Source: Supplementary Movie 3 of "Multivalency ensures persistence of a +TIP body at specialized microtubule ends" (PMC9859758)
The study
The authors study three budding yeast proteins that associate with microtubule plus-ends, Kar9, Bim1 (EB1 family) and Bik1 (CLIP-170 family). They purify them from bacteria, mix them in different combinations at different salt and protein concentrations, and separately study mutants in living yeast.

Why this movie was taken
It belongs to a set of test-tube movies comparing the full three-protein mixture with mixtures lacking one protein and with single proteins. Here Bim1 is left out: only Kar9 and Bik1 are present. There are no cells and no microtubules. According to the methods, proteins are mixed in high-salt buffer, then diluted to 10 µM each and 220 mM NaCl in a chambered coverglass, without a crowding agent. Single panel, greyscale phase contrast (transmitted light), one plane close to the glass; no fluorescent marker is shown. The printed clock runs from 0 to 183 s over 62 frames, about 3 s apart. The delay between dilution and 0 s is not given. No scale bar in the frames.

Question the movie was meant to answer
What does the Kar9 and Bik1 mixture look like at reduced salt, and how, if at all, does it change over about 3 min?

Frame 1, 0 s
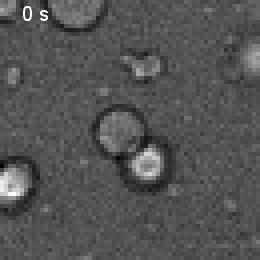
Kar9 and Bik1 have already separated from solution into protein-rich bodies by 0 s, so at 220 mM NaCl this pair can condense without Bim1, a crowding agent or microtubules. In yeast, Kar9 gathers with Bim1 and Bik1 at the plus-ends of microtubules from one spindle pole and links them to the myosin Myo2, which pulls them along actin cables to orient the spindle toward the bud. Kar9 self-associates, Bim1 and Bik1 are dimers, and the three bind one another, so they can build a multivalent network. High salt presumably weakens these contacts, and dilution restores them. The movie asks what network remains without Bim1, and whether it behaves as a liquid or sets.

Phase contrast reports local protein density and thickness. Several bodies have smooth, round outlines, as surface tension would produce in droplets. Their brightness differs, probably because some sit taller and others have spread on the glass. Two touch at the centre but keep separate outlines: they may be about to fuse, resisting fusion, or merely overlapping in depth. A smaller, irregular body nearby could be a clump or droplets caught merging. Small specks between them may be young condensates. One frame cannot establish fluidity; fusion and rounding would.

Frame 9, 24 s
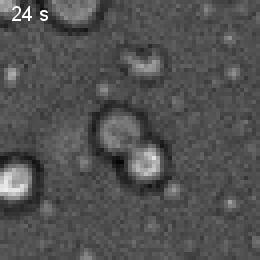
The Kar9–Bik1 condensates mostly hold their shapes over these 24 s, while the touching pair may be starting to join. The dark boundary between the two has faded, leaving a lighter bridge, but a notch still marks the junction and each partner keeps its own rounded outline. Outlines across the field broaden at the same time, so a focus shift could mimic part of this. If it is fusion, it is slow, as expected where viscosity or glass adhesion resists surface tension.

The irregular body stays concave, so it has not relaxed like a free liquid drop; it is probably pinned to the glass or partly gelled. The small specks keep their positions, so they are probably stuck to the glass too. They look brighter and more numerous, which suggests growth or settling, though focus may contribute. Blurred bodies come and go, one drifting in toward the pair: condensates still suspended above the glass can supply more material.

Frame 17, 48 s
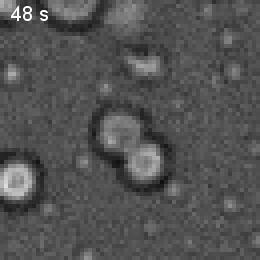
The Kar9–Bik1 condensates barely remodel over these 24 s, and the touching pair does not complete fusion. A lighter bridge still joins the two partners, but the notch persists and neither has lost its rounded outline. If they share a neck, it is widening very slowly, as expected if dense protein contacts make the material viscous or partly gelled, or if glass adhesion pins the edges. Partners merely pressed together remain possible.

The irregular body looks less concave but stays elongated. Its outline varies with focus, so I would not call this relaxation. The specks dim midway and return in the same places, which supports attachment to the glass but weakens my earlier suggestion that they were growing.

The blurred condensate I described as approaching the pair instead wanders away without joining it. Another blur, perhaps the same body, later appears beside the large upper droplet, so some material remains mobile above the glass.

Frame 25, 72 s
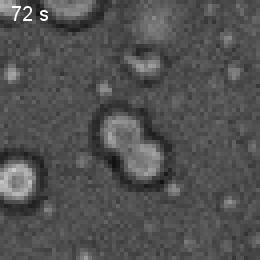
The joined Kar9–Bik1 condensates are probably fusing, but very slowly. The paler bridge between them looks somewhat wider than at 48 s, at broadly similar focus, and no dark boundary separates the partners even when the image is sharpest. The notches persist and both lobes stay rounded, so the pair is still a dumbbell more than a minute into the movie. Surface tension would pull a shared neck open, while high internal viscosity, partial gelation or adhesion to the glass would slow it. The widening is small enough that a focus contribution remains possible.

The irregular body supports the slow or pinned reading: in sharper focus its concave edge and thin projection are still there, so its apparent smoothing at 48 s was optical. The specks also hold their places, with no clear growth. A blurred, suspended condensate wanders above the irregular body without visibly joining it, so encounters alone have not brought visible coalescence here.

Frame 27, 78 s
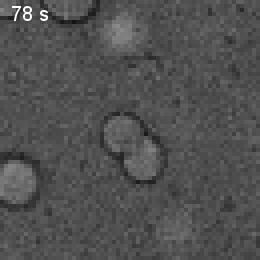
The Kar9–Bik1 condensates show no clear remodelling over these 6 s, and the joined pair is still a dumbbell. As the outlines sharpen, one continuous edge encloses both partners with no complete wall between them, which favours a shared neck over two bodies merely pressed together. The notches persist, so surface tension has still not rounded the pair. I would not read further widening from this interval, because focus changes the apparent neck.

The irregular body almost disappears and the specks fade, but this is not evidence of dissolution: several specks reappear as dark spots in the same places, the contrast reversal expected when focus passes through small objects. The larger droplets keep clear edges, probably because they contain a thicker layer of dense protein.

The suspended condensate moves from above the irregular body toward the large upper droplet, then down beside it, without joining either. It remains mobile in solution while the larger condensates stay put, probably held on the glass.

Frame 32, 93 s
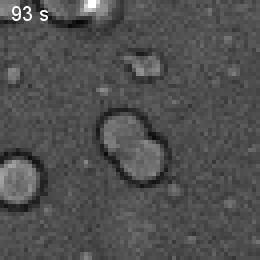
The suspended Kar9–Bik1 condensate meets the large upper droplet but has not visibly fused with it. It is still near the irregular body at 81 s and already overlaps the droplet's rim at 84 s. Over the next 9 s it shifts back and forth along that rim, sometimes mostly outside and sometimes over the droplet, and remains a separate, very bright spot at 93 s. A body that had merged should not keep moving independently, so it is probably passing over the droplet or loosely touching it. Its brightness probably reflects stacked protein and better focus, not new condensation. A fainter blur wanders beyond the lower end of the joined pair during the same seconds, so at least two condensates are suspended.

The joined pair's lower notch is shallower and its neck wider, from about 85% to 90% of the lobes' width. Because this is a ratio, general broadening of the outlines does not explain it, which favours slow fusion; both lobes remain distinct.

The irregular body regains its outline and projection, and the specks return bright where several were dark at 78 s, so both had persisted. The body has not rounded, consistent with pinning or partial gelation, although its upper notch is less dark than in the first seconds.

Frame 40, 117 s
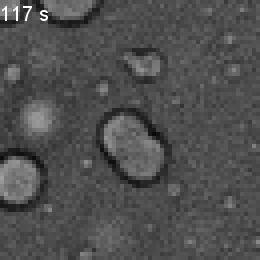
The joined Kar9–Bik1 condensates are fusing slowly, and this interval gives the clearest evidence so far. At 93 s a dim waist still separated two lobes; by 117 s one fairly even protein-rich interior runs through both, the lower notch has almost flattened, and the neck has reached about 95% of the lobes' width. The pair also shortens by about 5%, so protein is already moving in from the ends as well as filling the notches. The change builds over several frames and the pair keeps its place, so focus alone is an unlikely cause. Surface tension is probably driving this against high viscosity or glass adhesion. The remaining upper notch suggests uneven pinning.

The suspended condensate still straddles the large upper droplet's rim at 96 s and is clear of it by 99 s, leaving the rim smooth. Their contact was therefore overlap or loose touching, not fusion. A blurred body, possibly the same one, then wanders between the left-hand speck and droplet, fading and returning as its height changes. A second, fainter body drifts past below the joined pair until 102 s, so identities across gaps are uncertain.

The irregular body keeps its projection, but its upper notch is filling with protein. It is probably relaxing too, more slowly than the pair. The specks look crisper in place, without clear growth.

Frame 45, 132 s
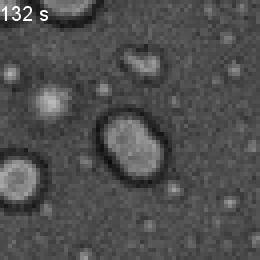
The joined Kar9–Bik1 condensates continue to relax slowly toward a single body. Their lower side stays nearly straight and the remaining upper notch softens through 129 s, so the pair now looks more like a capsule than a dumbbell. Its length-to-width ratio falls from about 1.5 to 1.4, mainly because it widens; any further shortening in this interval is too small to separate from the broader rim at 132 s. Surface tension has nearly closed the sharply curved neck, where its pull is strongest, and now has only the gentler difference between ends and flanks to work with, against viscosity or adhesion to the glass.

At least two condensates remain suspended: at 120 and 123 s one blur overlaps the left-hand speck while another wanders below the pair. The speck persists alone afterwards, and a blur near the left-hand droplet at 126 s moves off again, so neither encounter produced visible fusion.

The irregular body stays elongated with its projection, but its upper notch has filled further in frames of similar focus. Protein is therefore probably flowing in this body too, only partly and slowly.

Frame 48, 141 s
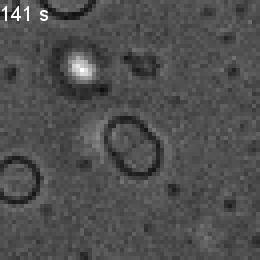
The joined Kar9–Bik1 condensates are now a capsule-shaped body within one continuous edge, although the last trace of the neck has not gone. At 141 s the edge sharpens to a thin line with only slight dents on the two flanks, but a faint darker line still crosses the interior at the waist. It may mark a slightly thinner neck or the curved surface between the two original domes. The outline shrinks abruptly as this focus change comes, so its smaller size is not contraction. The deep notches seen at 78 s, when the specks were also reversed to dark, are nearly gone, which makes slow fusion more secure than a focus effect. The body remains elongated, so viscosity or adhesion still limits rounding.

The irregular body turns dark like the specks but keeps its projection, so it has not dissolved.

A suspended condensate moves from between the left-hand speck and the joined pair toward the irregular body and brightens while the specks darken, so it lies at a different height. It passes close to one speck, which persists separately. Fainter blurs beside the joined pair and beyond its lower end are probably further suspended condensates.

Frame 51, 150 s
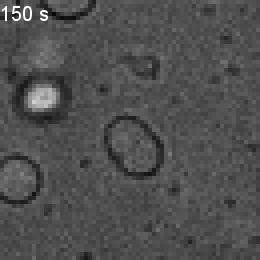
Kar9–Bik1 condensates still meet more often than they fuse. The bright suspended body lingers beside the speck near the irregular body until 147 s, then moves about twice the width of its centre away by 150 s, leaving the speck in place. It now shows a broader, flatter centre and a tighter rim, probably because it is sinking toward the focal plane and the glass rather than growing. A fainter body, probably the blur that lay beside the joined pair, moves around it without visibly joining; the two may pass at different heights.

The joined pair relaxes little further. Its upper flank now looks smoothly convex, while a slight dent remains on the lower one. The faint line across the waist, distinct at 141 and 144 s, is much weaker from 147 s, perhaps the last of the neck evening out, though focus also changes. The irregular body fades but keeps its projection, so it remains angular; in this focus its notch cannot be judged.

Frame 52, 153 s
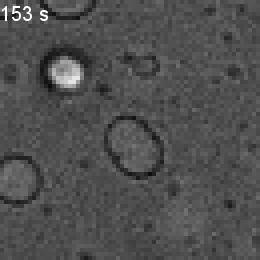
The bright suspended Kar9–Bik1 condensate is still free in solution and has not landed on the glass. In 3 s it moves about the width of its bright centre, back toward the irregular body and reversing much of its retreat from the nearby speck. Reversals like this fit Brownian wandering better than steady flow, while the glass-bound specks and large condensates stay put. Its centre is no dimmer or clearly broader than at 150 s, so my suggestion that it was sinking toward the glass gains no support.

The fainter body beside it is no longer visible. It may have changed height or be hidden by the brighter one; the bright body has not clearly grown, so I would not call this fusion. A faint blur below the joined pair is probably another suspended condensate.

The joined pair keeps its length and a trace of its lower dent, so rounding remains slow. The irregular body looks more like a small loop, but its projection remains, so this is probably focus, not relaxation.

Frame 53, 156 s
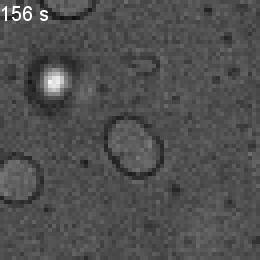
The suspended Kar9–Bik1 condensate keeps wandering above the glass, now moving about half the width of its bright centre away from the irregular body and its neighbouring speck. Its centre shrinks and brightens while the dark ring around it broadens and softens. The glass-bound outlines do not blur in the same way, so it has probably changed height, most likely moving farther from the glass, rather than lost protein. A faint blur now lies between it and the speck. If this is the faint companion lost at 153 s, that body had been hidden or out of focus and did not fuse.

The joined pair has not rounded further. A shallow dent and weakened edge show again on its upper flank, so my description of that flank at 150 s as smoothly convex overstated the relaxation; the dent is more likely a remnant of the neck than a new constriction. The specks hold their places, and the irregular body fades to a partial loop, probably through focus.

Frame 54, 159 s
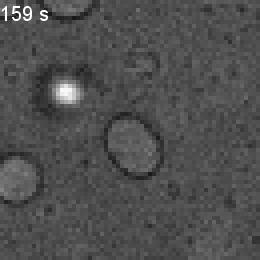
The suspended Kar9–Bik1 condensate reverses again, moving a little over half the width of its bright centre toward the joined pair and the nearby speck without reaching either. This back-and-forth over successive frames still fits Brownian wandering in the solution. Its dark ring fades on the side facing the pair, where the faint companion lay at 156 s and is no longer distinct. The companion may now overlap that side at another height, or it may have drifted out of focus. The bright centre has not clearly grown, so this is not evidence of fusion.

The joined pair keeps its length and orientation. The upper-flank dent I noted at 156 s is hard to see now, and the edge there is continuous. Because this detail comes and goes between frames, it is a poor measure of relaxation; the persistent elongation is the firmer sign that rounding is slow. The specks and irregular body fade together, most likely through focus rather than dissolution.

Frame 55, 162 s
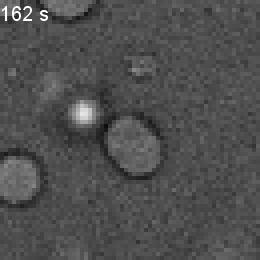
The suspended Kar9–Bik1 condensate makes its closest approach to the joined pair in recent frames, but the two have not fused. It moves about the width of its bright centre toward the pair, a second step in roughly the same direction. Two such steps are still compatible with Brownian wandering and do not require attraction. Its dark ring now overlaps the pair's rim, but that halo is partly optical. The bright centre stays separate and the pair's edge does not bulge toward it, so contact is not shown.

A faint blur appears behind the moving body, near the place it has just left. This is probably another suspended condensate, perhaps the companion lost at 159 s, which would mean it had been hidden or out of focus rather than absorbed. Its identity is uncertain.

The joined pair remains elongated, with no clear further rounding. The left-hand speck and the irregular body brighten in place as focus shifts, so their fading at 159 s was not dissolution.

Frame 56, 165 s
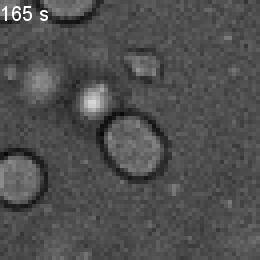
Two suspended Kar9–Bik1 condensates now part company, which supports independent Brownian wandering over steady flow or attraction to the joined pair. The bright one moves about half the width of its centre, past the end of the pair toward the irregular body, and the pair's edge stays intact, so their close approach at 162 s produced no fusion. The fainter one brightens into a compact spot and moves the other way, toward the left-hand speck. It is clearly a separate body, probably the blur seen at 162 s now at a different height.

A small bump appears on the bright condensate's rim, near where a glass-bound speck has been. This is probably the speck overlapping it, not a bud or a fusion.

As outlines sharpen, the joined pair shows a smooth, continuous edge with no definite notch, but it remains an oval about 1.2 times as long as wide. The irregular body's upper notch is now filled with protein, leaving a flat upper side, a slanting flank and a short projection. It has therefore relaxed in part, but less completely than the pair. Specks reappear with the focus change, so they are not newly formed.

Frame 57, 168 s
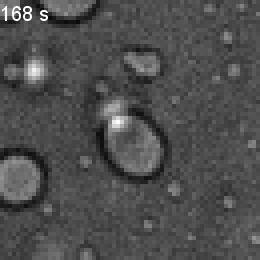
The suspended Kar9–Bik1 condensate now meets the end of the joined pair, but this frame cannot tell overlap from the start of fusion. It moves about the width of its bright centre and straddles the pair's edge, with one bright patch inside, a dimmer one outside, and the dark rim interrupted between them. Its light superimposed on the rim could produce this split if it lies above the pair, and a similar contact with the large upper droplet at 93 s came apart. A merger should leave the rim bulged or resealed around added material; separation would show overlap.

The glass-bound speck near its previous position now stands alone, supporting my reading that the bump at 165 s was overlap. The second suspended condensate becomes compact and bright beside the left-hand speck, which remains distinct, so proximity again has not meant fusion. Many specks sharpen together, more likely through focus than a burst of nucleation.

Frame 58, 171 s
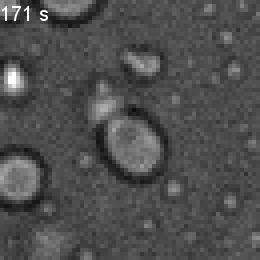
The suspended Kar9–Bik1 condensate backs off the end of the joined pair, so their contact at 168 s now looks more like overlap than the start of fusion. It shifts by roughly half its width, the bright patch inside the pair's edge vanishes, and the remaining bright body lies outside, running into the nearby glass-bound speck. The pair keeps its length and shows no added bulge. Its rim is still interrupted where the two lie closest, probably because the body's light and halo cancel the dark edge, but continued touching or a small transfer of protein cannot be excluded.

The second suspended condensate moves about its own width onto the left-hand speck, and the two can no longer be told apart. An earlier overlap there left the speck intact, so this is not yet coalescence. The irregular body keeps its projection, but its upper notch stays filled, so its relaxation is partial rather than absent.

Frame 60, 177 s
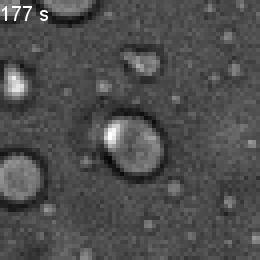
The suspended Kar9–Bik1 condensate returns to the joined pair, but it still cannot be said to have fused. It first slides along the pair's end, where the split bright patch and interrupted rim return. By 177 s most of its signal lies inside the edge as a compact, very bright spot, with only a faint glow outside. Its retreat at 171 s was therefore brief. The brightness probably comes from its light adding to the pair's, as in the earlier overlap on the large upper droplet. Protein merging into the pair should instead spread out and enlarge it. The pair has not clearly grown, and its rounder look is uncertain while the spot hides part of its rim. The glass-bound speck it ran into at 171 s stands alone again, so those two had not merged.

At the left-hand speck, the combined signal becomes lopsided, with a dimmer shoulder, suggesting the second suspended body and speck remain distinct. The irregular body keeps its projection.

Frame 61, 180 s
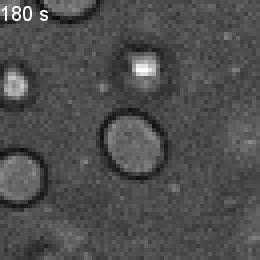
The suspended Kar9–Bik1 condensate most likely came off the joined pair without fusing. The bright spot is gone from the pair's end, the rim has closed into a continuous edge with no bulge, the pair covers the same area as at 165 s, at similar focus, and a similarly bright body now overlaps the irregular body. This move is at least three widths of the bright centre in 3 s, longer than most recent steps, so its identity is not certain. A small merger with the pair, plus the arrival of another suspended body, remains possible. With its rim fully visible, the pair is still an elongated oval, so its rounder look at 177 s was not completed relaxation.

At the irregular body, the bright signal and its halo hide the projection, while a dimmer glow extends toward the pair. This probably is overlap in depth; coalescence would need a lasting change in shape. At the left-hand speck the signal is now rounder and dimmer and has hardly moved since 174 s, as if the second suspended body has come to rest on the glass. Only a small bright point remains on its edge, where the speck lay, so the two may still be distinct.

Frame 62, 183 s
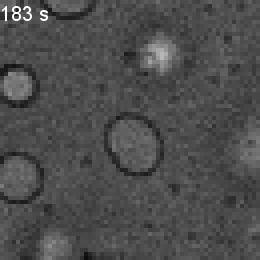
The second suspended Kar9–Bik1 condensate has probably settled on the glass at the left-hand speck. It has kept nearly the same place for several frames after wandering freely, and is now a round body with an even interior and a sharp dark rim, like the glass-bound droplets and in focus with them. Whether it has merged with the speck is open. The speck lay at what is now the body's edge, where the dark rim would hide it, since other specks reverse to dark with this focus shift.

The bright suspended condensate shifts by about the width its centre had at 180 s, away from the joined pair, and becomes broad and dim, probably through a change in height. Small dark patches beside and within its glow are probably the irregular body showing through with reversed contrast, which favours overlap, but its fate is unresolved.

The joined pair ends as a smooth, notch-free oval, about 1.2 times as long as wide, compared with 1.9 at 0 s. Over three minutes, Kar9 and Bik1 without Bim1 thus behave as a condensate that can flow, but relaxes slowly and unevenly, whether from viscosity, partial gelation or glass adhesion.

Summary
Kar9 and Bik1 bind themselves and each other, so reducing the salt probably lets these contacts build a network that separates from solution. Other work finds that Bik1 alone forms viscous droplets at reduced salt while Kar9 alone aggregates (PMC11782662), so Bik1 probably supplies much of the fluidity here. Condensates were already present at 0 s, some on the glass and others wandering above it. Two touching condensates fused slowly: the dark boundary between them faded over the first 24–48 s, the neck grew from about 70% of the lobes' width at 0 s to 90% at 93 s and 95% at 117 s, and the notches were almost gone by 141 s, when a faint line still crossed the waist. The pair shortened and rounded throughout, with a length-to-width ratio of about 1.9 at 0 s, 1.6 at 93 s and 1.2 at 165 s, and was still oval at 183 s. The small irregular body kept its projection and stayed angular, but its upper notch filled steadily and was gone by 165 s, so it relaxed in part. Suspended condensates overlapped the large upper droplet at 84–96 s and the joined pair at 168–177 s without lasting fusion, although a small transfer at 177–180 s cannot be excluded. Another settled at the left-hand speck by 183 s; whether they merged is unresolved. Specks showed no clear growth.

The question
At 220 mM NaCl, Kar9 and Bik1 form micrograph-resolved, mostly round condensates without Bim1, and over 3 min these change mainly by slow fusion, settling and wandering. The movie answers this descriptive question clearly: 0 s shows the condensates, and 0, 93, 117, 141 and 183 s show fusion and incomplete rounding. It answers only partly what material they are. Flow is supported by one clear fusion and one partial relaxation in one field, but viscosity, partial gelation and glass adhesion could each slow it. The onset of condensation was missed, and focus changes limit size measurements. The companion movies give context: Bik1 alone fuses and rounds within about 25 s, the three-protein mixture in about 2 min, Kar9 with Bim1 needs more than 5 min, and Kar9 alone stays an irregular clump over 10 min. Without scale bars or matched droplet sizes, these times cannot be turned into viscosities.

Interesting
First, fusion takes minutes here, yet Bik1 alone rounds within tens of seconds in a droplet that looks larger. Kar9 may stiffen the network, or these bodies may be pinned to the glass. Slowness is fairly certain, its cause is not. Fusing suspended droplets with optical tweezers, at several Kar9 to Bik1 ratios and on fresh and aged samples, and photobleaching labelled proteins would separate these.

Second, suspended condensates repeatedly overlap others and leave. They may pass at different heights, or a slow-draining film or surface charge may resist coalescence. Height differences seem likelier. Fast three-dimensional imaging with two differently labelled droplet populations would show true contact and mixing.

Third, the left-hand droplet and the smaller partner of the pair start bright and become much dimmer by 93 s. The left-hand droplet's bright centre roughly doubles in width and its inner edge moves into the field, while its dark outline widens only slightly. Landed condensates may wet the glass and flatten, though sliding and focus contribute and confidence is low. Side-view confocal imaging on bare and passivated glass would test this.

